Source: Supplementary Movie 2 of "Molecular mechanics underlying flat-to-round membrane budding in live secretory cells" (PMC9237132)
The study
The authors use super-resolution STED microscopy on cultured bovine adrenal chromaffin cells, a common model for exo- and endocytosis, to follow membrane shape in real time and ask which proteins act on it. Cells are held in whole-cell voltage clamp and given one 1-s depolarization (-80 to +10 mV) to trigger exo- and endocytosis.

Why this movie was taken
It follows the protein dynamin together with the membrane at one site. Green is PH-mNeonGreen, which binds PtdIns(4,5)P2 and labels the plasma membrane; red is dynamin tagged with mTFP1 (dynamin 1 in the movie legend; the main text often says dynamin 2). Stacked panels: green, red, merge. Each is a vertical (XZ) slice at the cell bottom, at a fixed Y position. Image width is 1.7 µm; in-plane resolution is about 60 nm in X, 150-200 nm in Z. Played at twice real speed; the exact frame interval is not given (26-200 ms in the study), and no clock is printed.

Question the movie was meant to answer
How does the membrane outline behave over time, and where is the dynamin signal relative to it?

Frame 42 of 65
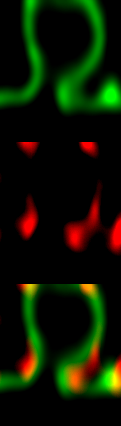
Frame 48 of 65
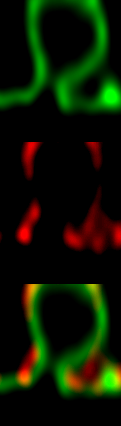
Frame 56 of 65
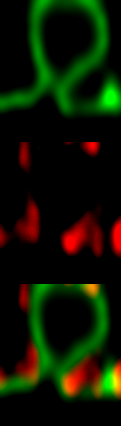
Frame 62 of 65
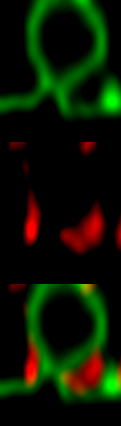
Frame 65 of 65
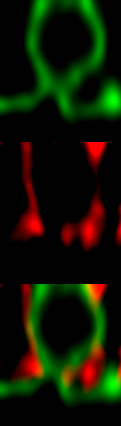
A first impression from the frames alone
Dynamin does not converge with the membranes; a gap of about 0.3 µm remains, and near-side dynamin sits below the pinch point. Frames show: the PH-labelled flanks merge from about frame 54, yet the facing dynamin edges stay roughly 0.3 µm apart to the end. On the near side, the bright dynamin in frames 54-57 lies at the lower lip, closer to the surface than the narrowest point, and in frames 59-65 its peak lies in the cytosolic pocket. Established knowledge: classical dynamin collars wrap a narrow neck directly. Inference: dynamin may act here from outside, on the wider lip or through actin, rather than as a tight ring at the narrowest point. A small population at the neck could be too dim to appear.

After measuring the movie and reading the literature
Visible dynamin stays beside the closing neck
In one movie of one membrane pit, the dynamin that can be seen moves in with the closing walls but is still about 0.3 µm apart when the walls touch, so it lies beside the neck, although a faint ring at the neck itself could be hidden.

A membrane pit in a chromaffin cell grows, then its two sides come together at the base. The first reader noted that dynamin on either side never meets, and that near-side dynamin lies below the narrowest point. This is one event in one movie; no other movie can test it.

First, what limits the claim. The channels have no calibration I could find, most red pixels are clipped to black, and a test of whether dynamin stops while the walls continue gave mixed answers. Measured by shortest distance, dynamin stalls at about 320-350 nm while the walls go from 272 to 195 nm. Measured along the same rows, dynamin keeps falling, from 437 to 367 nm, as the walls go from 332 to 285 nm. A late stall is therefore not established.

What is seen: with the walls merged, visible dynamin is still more than 200 nm apart in 13 of 13 frames, and more than 280 nm in 12 of 13 at the middle threshold or 9 of 13 at the lower one. The same measure finds the membrane merged from frame 54. Before that, dynamin clearly did converge, from about 510 to 340 nm along with the walls, so 'does not converge' is wrong for the movie as a whole.

Much of the gap is optics: one wall looks 183 nm thick, so two touching walls nearly fill it. Dynamin peaks sit 100-250 nm outside the walls late on, yet its inner edges often reach the wall, so some may be membrane-bound. Near-side dynamin is below the pinch by centroid in 13 of 13 frames, but only 3 of 13 frames have a peak more than 200 nm below, and its peak is not clearly below in frames 61-65. That part is near the Z resolution.

Cause is untested. A broad pool beside the neck fits best. A small hidden collar is quite possible: the authors note that energy transfer could dim dynamin near the membrane label, and show a dynamin spot at the pore with both colour orders. Action from the outer lip or through actin has no direct evidence here.

The source paper is the nearest result. Fig. 4c is this event, but its plotted distances end at about 240 and 190 nm, near frame 46-50. In 7 of 9 plotted events both distances end below resolution, and in Fig. 6f dynamin fuses at closure. Dynamin outside the membrane ring is already shown and stated. What remains new is one event with a residual gap that the plot leaves out.

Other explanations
1. A membrane-bound collar exists at the pinch but is unseen (clipping, background subtraction, deconvolution, few molecules, mTFP1-to-mNeonGreen FRET within ~10 nm). For: red is zero at the pinch and most pixels are clipped; authors concede FRET may underestimate dynamin; Supp. Fig. 8a,b shows a spot at the pore in both colour orders. Against: FRET cannot displace the visible peaks by 100-190 nm. Compatible with the best explanation; about 0.6 that some collar is present.
2. Slice effect: ring closes out of the fixed Y plane. For: single plane; dynamin ring patchy in XY (Fig. 4e). Against: the walls merge in this plane. About 0.2 as main cause.
3. Channel misregistration. For: ~140 nm Z preference early. Against: cannot alter a red-to-red gap; lowering red would put it further below the pinch. About 0.05 for the gap, 0.25 for the height claim.
4. Dynamin constricts from the outer lip or through actin, with no tight ring (the first reader's inference). For: the geometry; source model has actin and dynamin together at the base. Against: no force or actin measured; latrunculin A and cytochalasin D do not reduce this transition. About 0.1.

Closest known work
Nearest, opened: PMC9237132 (source). Same event, same flanking dynamin and inward motion; differs in stating convergence and not plotting the merged stage. What is left as new: in 1 event, visible dynamin still ~0.3 µm apart with the walls merged.
PMC11166961 (opened, passages): clathrin puncta flank and move with the constricting pore in the same cells (3 events), at base/pore; another protein.
PMC12526769 (opened, passages): dynamin 2 and PI4P at the pre-Ω pore; no stand-off mentioned in passages read.
PMC10761761 (opened, passages): review reusing the source figure.
Abstract only: PMC4386032 and PMC9127447 (Vps1 / dynamin 2 and actin bundling), PMC8437954 (helical collar).

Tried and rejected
Claim of a progressive late stall: dropped, because same-row distances show red falling with the walls (437 to 367 nm) in frames 54-65. The Spearman of -0.56 for frames 53-65 (13 non-independent frames) is not used as evidence. Automatic pinch path failed from frame 58 (false 14 nm red gaps), replaced by a fixed dividing line. Inner-edge membrane gap minus red gap rejected because blur closes the inner gap early. Global channel offset inconsistent over time, no correction applied. Reading scale from the Fig. 4c bar too uncertain.

